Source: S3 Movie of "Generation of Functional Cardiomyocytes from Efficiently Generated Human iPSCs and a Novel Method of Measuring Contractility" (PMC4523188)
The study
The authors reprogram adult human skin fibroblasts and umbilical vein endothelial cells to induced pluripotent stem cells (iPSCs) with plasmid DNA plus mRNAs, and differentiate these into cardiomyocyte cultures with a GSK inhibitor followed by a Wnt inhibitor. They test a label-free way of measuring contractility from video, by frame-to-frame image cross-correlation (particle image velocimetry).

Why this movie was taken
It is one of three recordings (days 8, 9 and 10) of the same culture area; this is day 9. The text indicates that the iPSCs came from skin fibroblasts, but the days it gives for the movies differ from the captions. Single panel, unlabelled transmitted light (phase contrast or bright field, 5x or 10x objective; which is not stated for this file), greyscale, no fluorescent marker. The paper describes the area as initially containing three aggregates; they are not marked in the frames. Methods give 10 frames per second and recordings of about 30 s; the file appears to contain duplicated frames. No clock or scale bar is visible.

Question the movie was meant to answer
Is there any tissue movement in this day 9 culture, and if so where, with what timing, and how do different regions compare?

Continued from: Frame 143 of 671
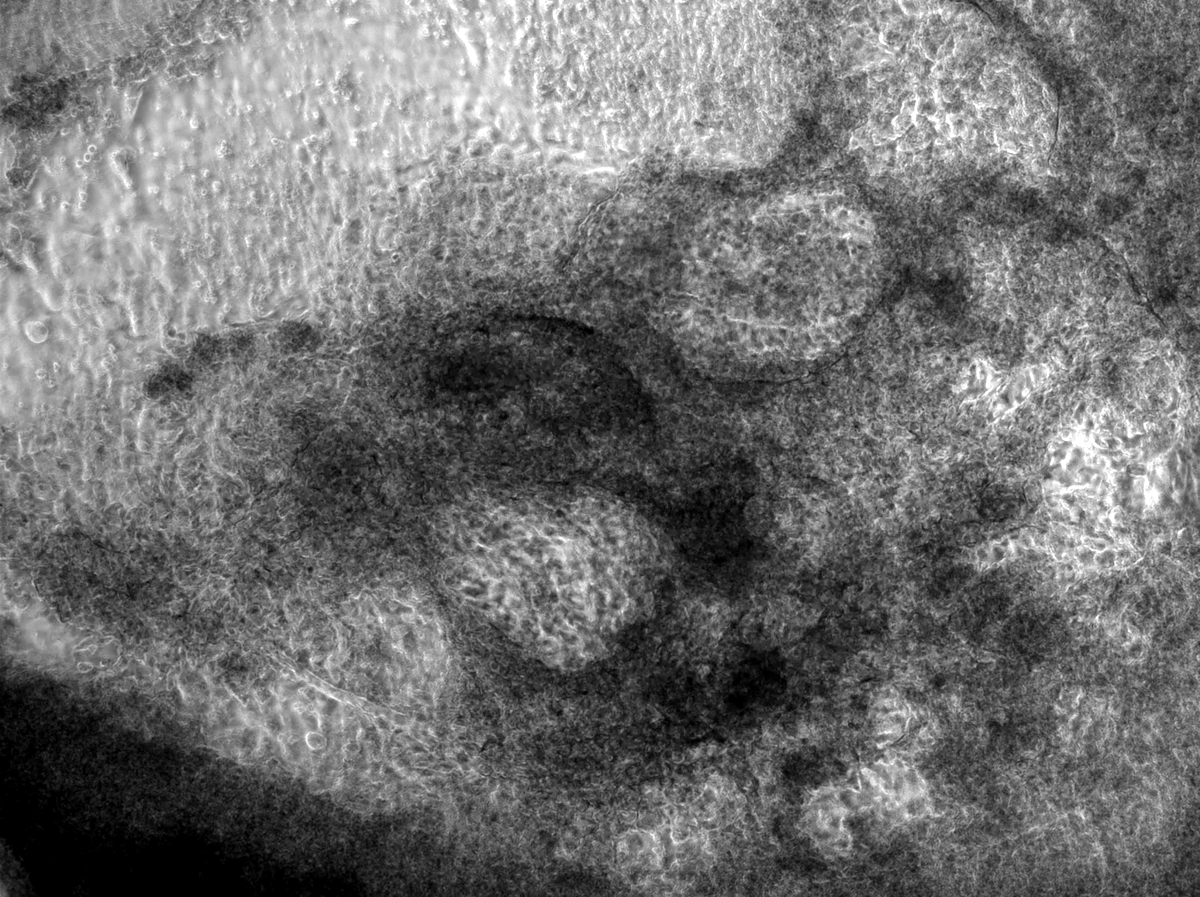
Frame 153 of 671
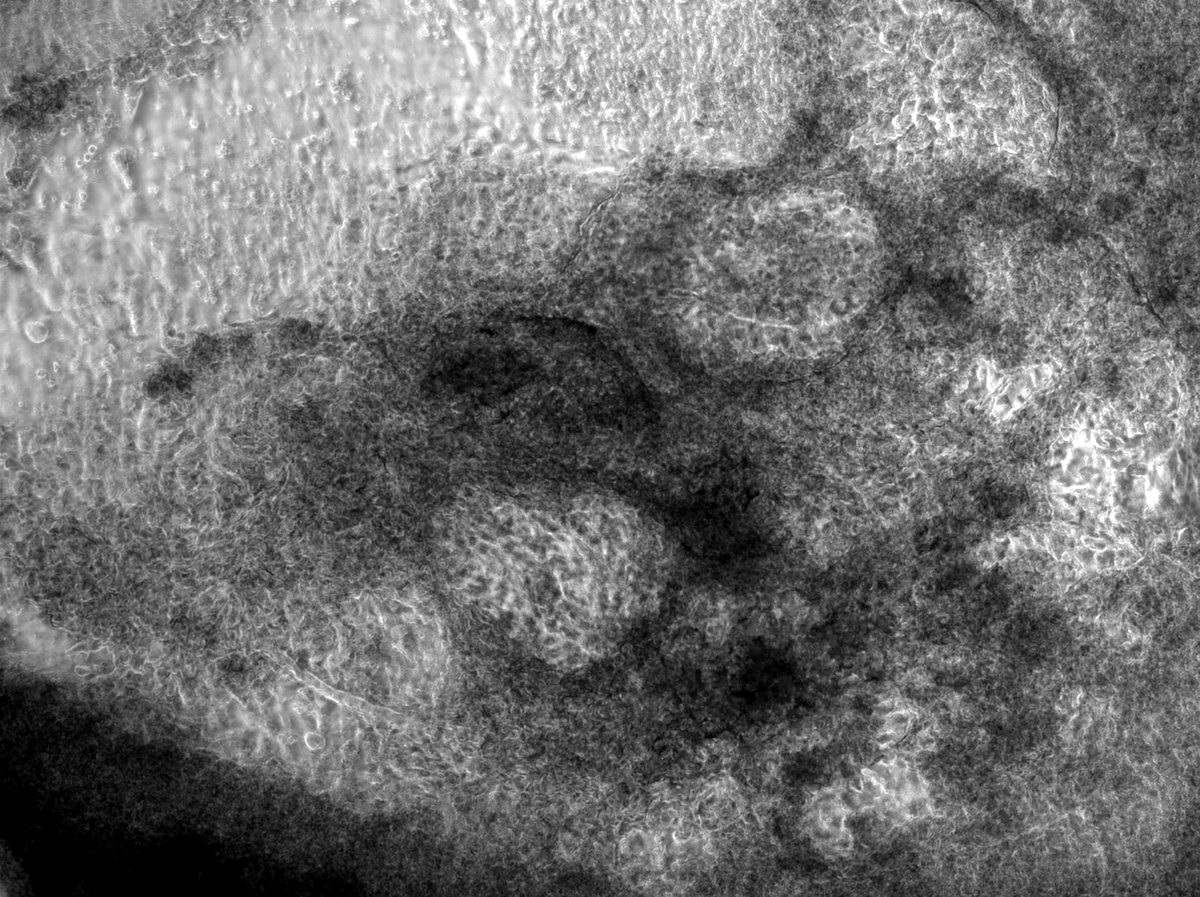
The flank lets go of the contraction while the band keeps hold of it. The flank cells stay bunched for about two frames, then loosen over the next three to six until their dark patch is diffuse. The compact cluster beside the upper island opens into a ring with a paler centre, the island's lower rim softens, and the lower island's upper margin rises. This fits falling cytosolic calcium, cross-bridge detachment and elastic recoil on that side.

The band next to the dense clump has released little by the end: its open patches remain drawn in, and its cells only shift sideways into a coarser, streaked texture. Between frames 149 and 153 the lower clump swings from its place near the lower island toward the band, past where it rested before the beat, and the dense clump moves the same way. Once the flank stops pulling, a still contracted band would do this; passive recoil alone would not readily carry tissue past rest. Prolonged shortening in the band is therefore more likely than mere viscous lag. The translucent sheet remains still.

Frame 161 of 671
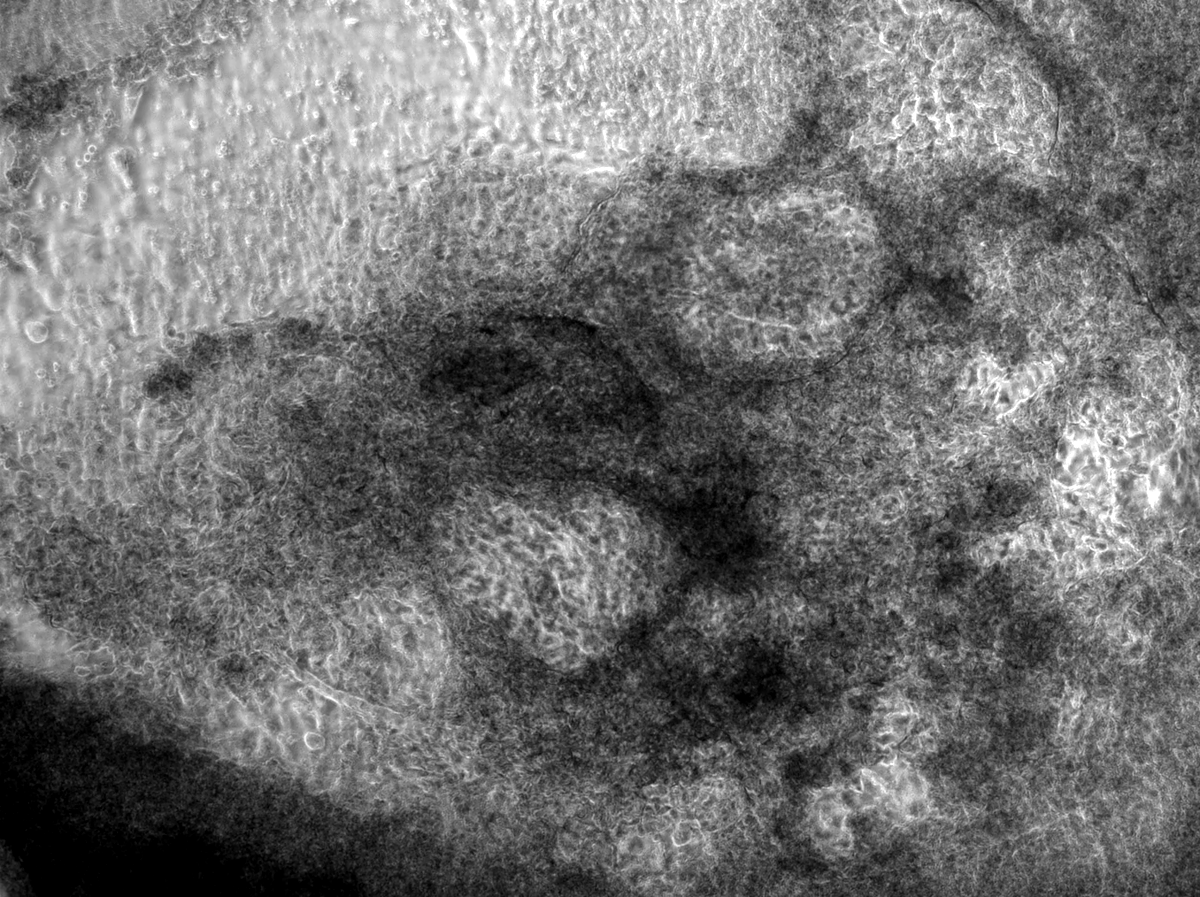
The band beside the dense clump now relaxes, after the flank and upper island have already settled. Its streaked cells spread into a more granular texture, the small open patch widens, and the neighbouring large one shifts outward. Most of this happens between frames 155 and 161, probably within 0.3 s. As the band lets go, the lower and dense clumps, which it had been pulling toward itself, slip back toward the lower island in the same frames. The flank and the upper island barely change, and the translucent sheet stays still.

The small ring-like structure and distinct dark patch that sharpened in the band at frame 21 reappear, five beats later. The band's delay is therefore part of each beat, not a stray event. Because the clumps return exactly as the band loosens, the band was probably still contracted and only now has its cytosolic calcium fallen far enough for cross-bridges to detach. Longer action potentials or slower calcium removal in the band's myocytes could cause this; displacement alone cannot separate them.

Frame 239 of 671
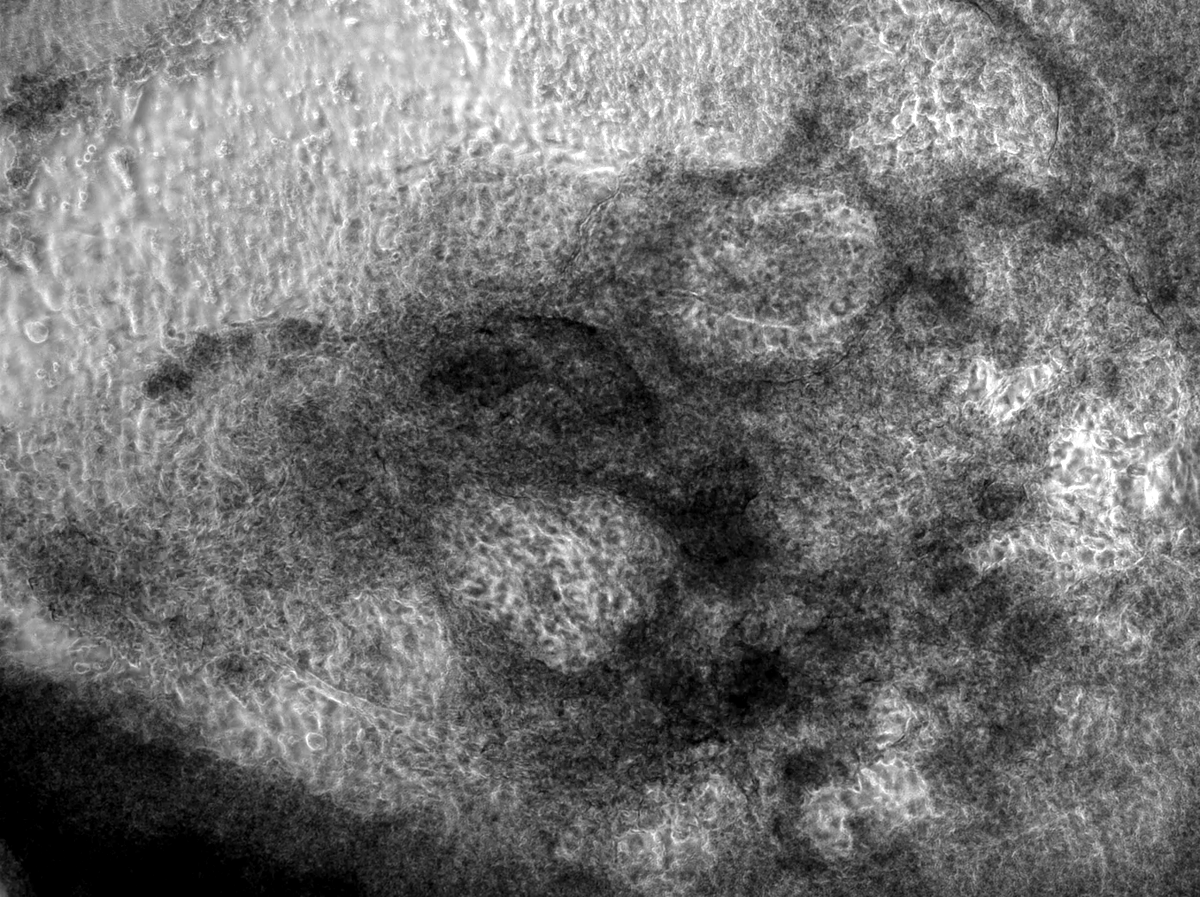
The two sides of the culture no longer beat one to one. The flank, with the ridge and upper island, contracts four times, at about frames 169, 195, 203 and 233; the lower clump and band contract three times, at about 173, 201 and 231. At 169 the flank leads and the band follows some four frames later. At 195 the flank contracts fully by itself while the lower clump stays at rest and only the band's upper part is tugged slightly; the clump and band then shorten at about 201 to 203, and the flank, already half released, contracts again with them. The last beat starts at the lower clump, with the flank one sampled step behind.

This fits two pacemaking sites joined by weak or unreliable coupling. An impulse from the flank may have been delayed or blocked on its way to the band, or the band may have fired independently. The flank's quick second contraction suggests that the band's impulse can cross back once the flank has recovered.

In the current frame the flank is more than half released while the band is still contracted. The translucent sheet remains still.

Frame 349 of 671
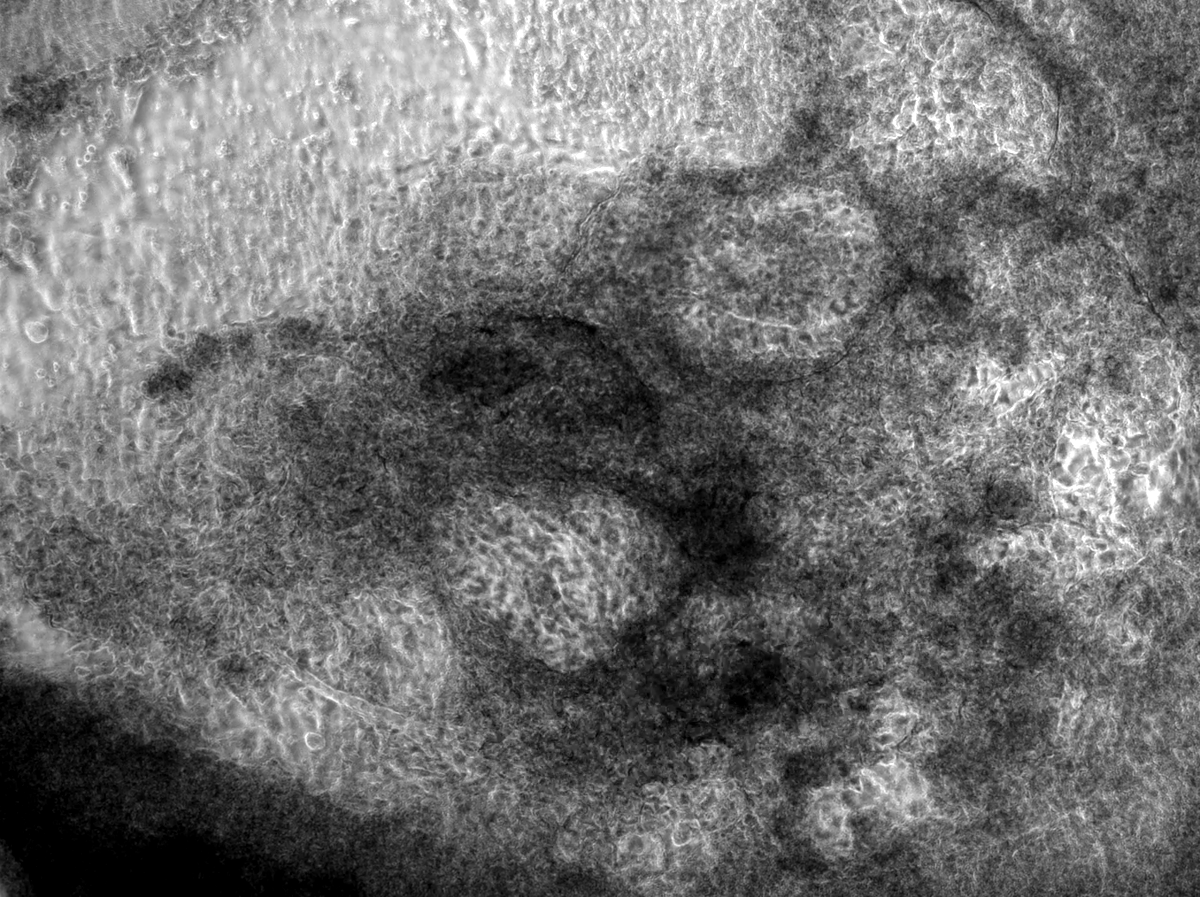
The band pauses for about 44 frames, probably 2 s, and the flank does not wait for it. After the shared beat near frame 231 to 233, the flank, ridge and upper island contract fully at 265 and release by about 273, while the lower clump, lower band and open patch stay almost at rest. The lower clump and band then contract at 275, and by 277 the flank has contracted again, about 12 frames after its own beat. Shared beats follow near 297 to 299 and 327 to 329, so the band's intervals alternate between about 22 and 30 frames.

During the pause the flank probably acts as an escape pacemaker whose impulse fails to enter the band or enters very late. A late, independent firing of the band would look the same. Conduction block where excitable tissue narrows or meets fibroblasts occurs in other human iPSC cardiomyocyte cultures, though there under fast pacing (PMC6610482).

The current frame catches another beat starting: the lower clump is already pulled toward the lower island and the dense clump has begun to move, while the flank, upper island and open patch still rest. The translucent sheet stays still.

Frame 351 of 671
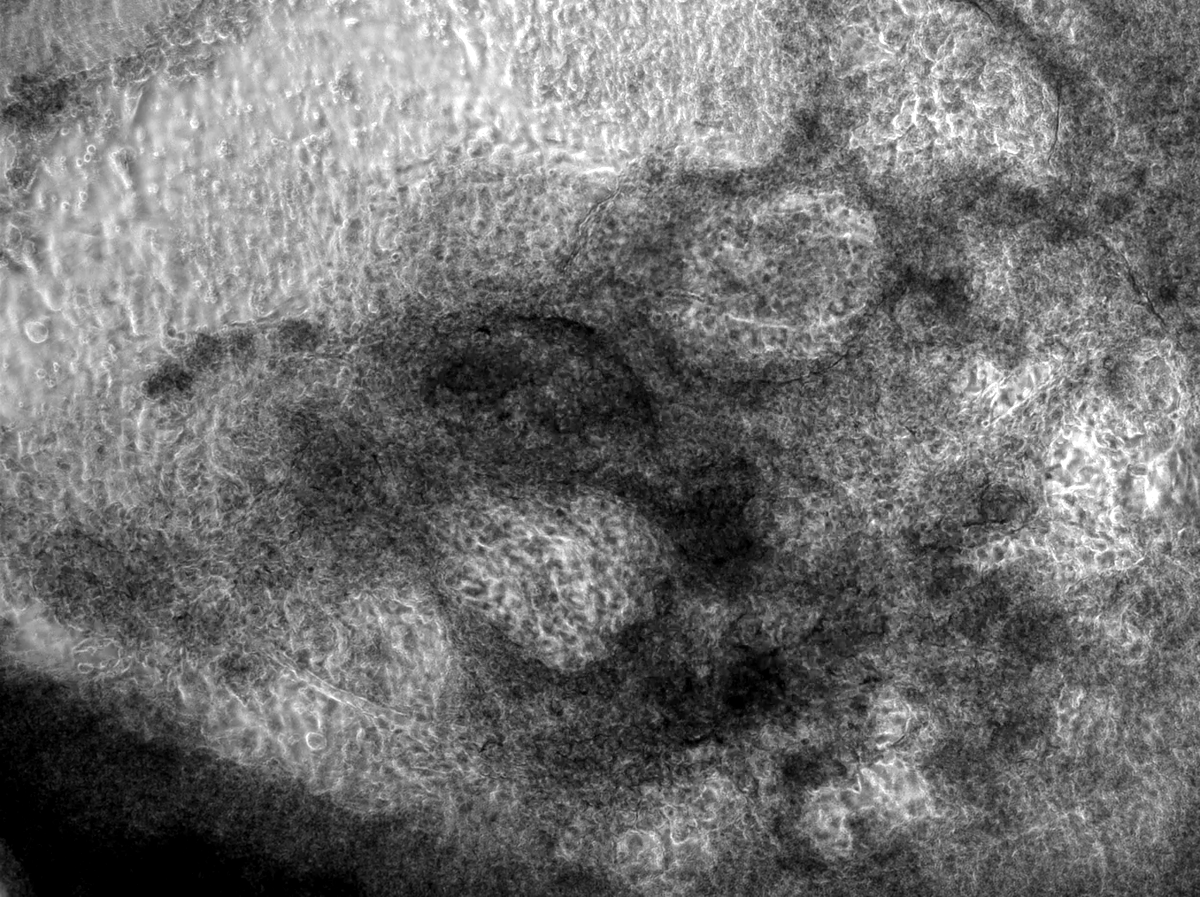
The beat that had just begun at the lower clump now spreads through the whole cardiac tissue in two frames, probably about 0.1 s. The large open patch and the band's small rounded dark patch are pulled toward the dense clump, creases sharpen beneath that patch, and the lower clump condenses. On the flank, cells gather into a compact dark patch, another darkens near the culture's edge, and the lower island's upper margin drops. A calcium rise in electrically coupled myocytes would produce this shortening, while softer, non-contractile cells may simply be dragged along or folded.

The lower clump had covered most of its stroke before the flank moved at all, and the open patch, at the far side of the band, also waited until now. The beat therefore probably began near the lower clump and reached the flank and the outer band at about the same time. In other human iPSC cardiomyocyte sheets conduction is near 20 cm/s (PMC6610482), so a delay visible at this sampling hints at slower or interrupted coupling. The translucent sheet stays still.

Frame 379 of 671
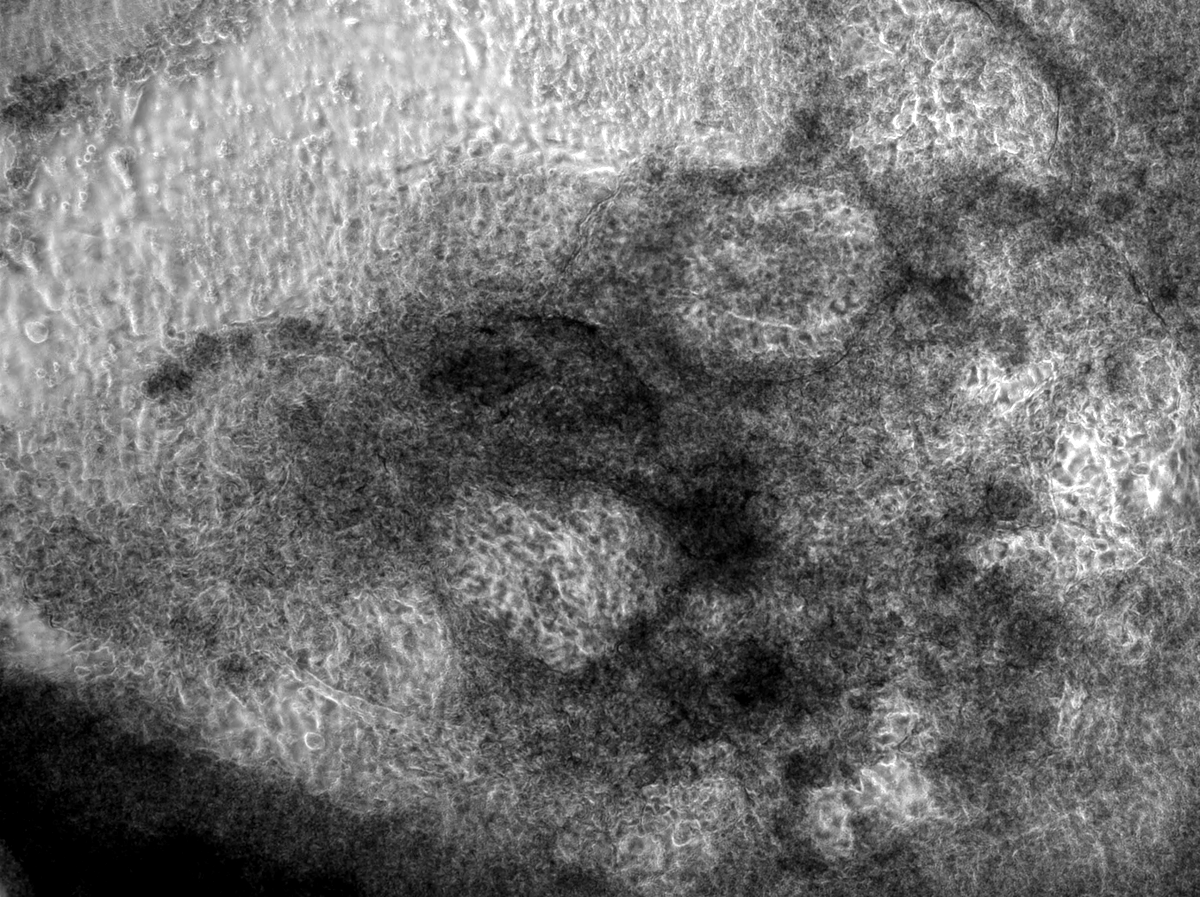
The cardiac tissue releases the contraction caught at frame 351 and then rests, so this interval shows one relaxation and the diastole after it. Flank cells beyond the lower island begin to loosen within about five frames and are diffuse by about nine. The band's small rounded dark patch stays compact at first, and its cells are still streaked when the flank has spread; it is half released near frame 366 and settled by about 371, as the creases beneath it fade and the open patches move back outward. The lower island's upper margin rises, again with release.

Little changes over the last nine or so frames, probably about 0.4 s. Cross-bridges have presumably detached, with cytosolic calcium low, while pacemaking cells drift toward threshold. The band's lag of about nine frames again fits prolonged contraction there, or slower calcium removal.

No new contraction has come on either side 28 frames after the last, so both pacemaking regions are slow on this cycle. The band has already varied between about 22 and 44 frames, so this need not mean a lasting change. The translucent sheet stays still.

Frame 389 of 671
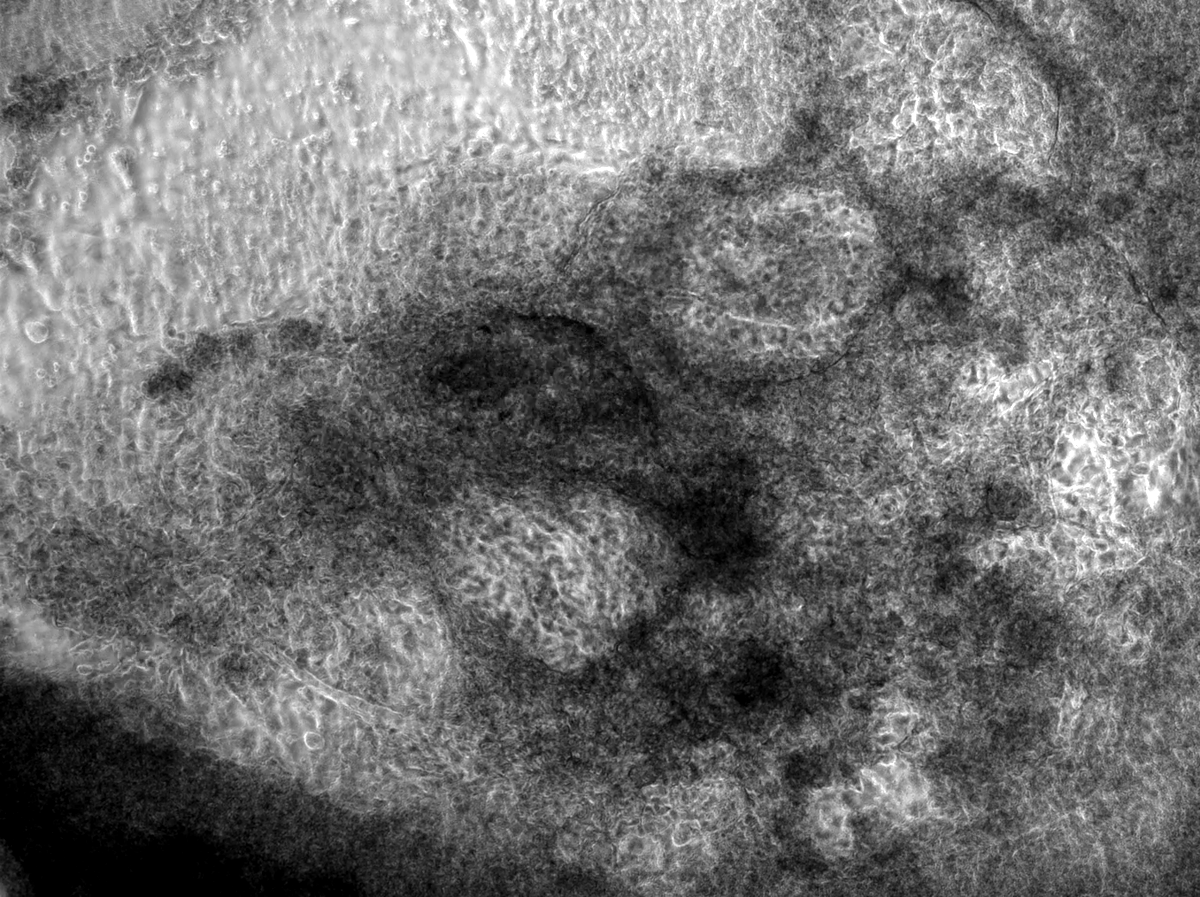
The cardiac tissue stays in diastole until about frame 387, then the flank begins to contract by itself within two frames, probably about 0.1 s. Cells beyond the lower island bunch into a dark patch, a second patch darkens near the culture's edge as its cells slide inward, the ridge is drawn toward the flank, and the upper island's rim stands out around a darker centre. The lower island's upper margin drops slightly. This fits calcium-triggered shortening, with passive cells folded or dragged along.

The lower clump, the lower band and the open patches have not moved, which repeats the flank's independent starts at frames 29, 169, 195 and 265. The flank therefore leads this beat, probably as an escape site: the contraction comes about 38 frames after its last, near 1.7 s, and the lower clump, which usually starts the beats, has not fired. Irregular pacemaking in immature myocytes is the simplest explanation for the long diastole, and cooling on the stage is possible. The translucent sheet stays still.

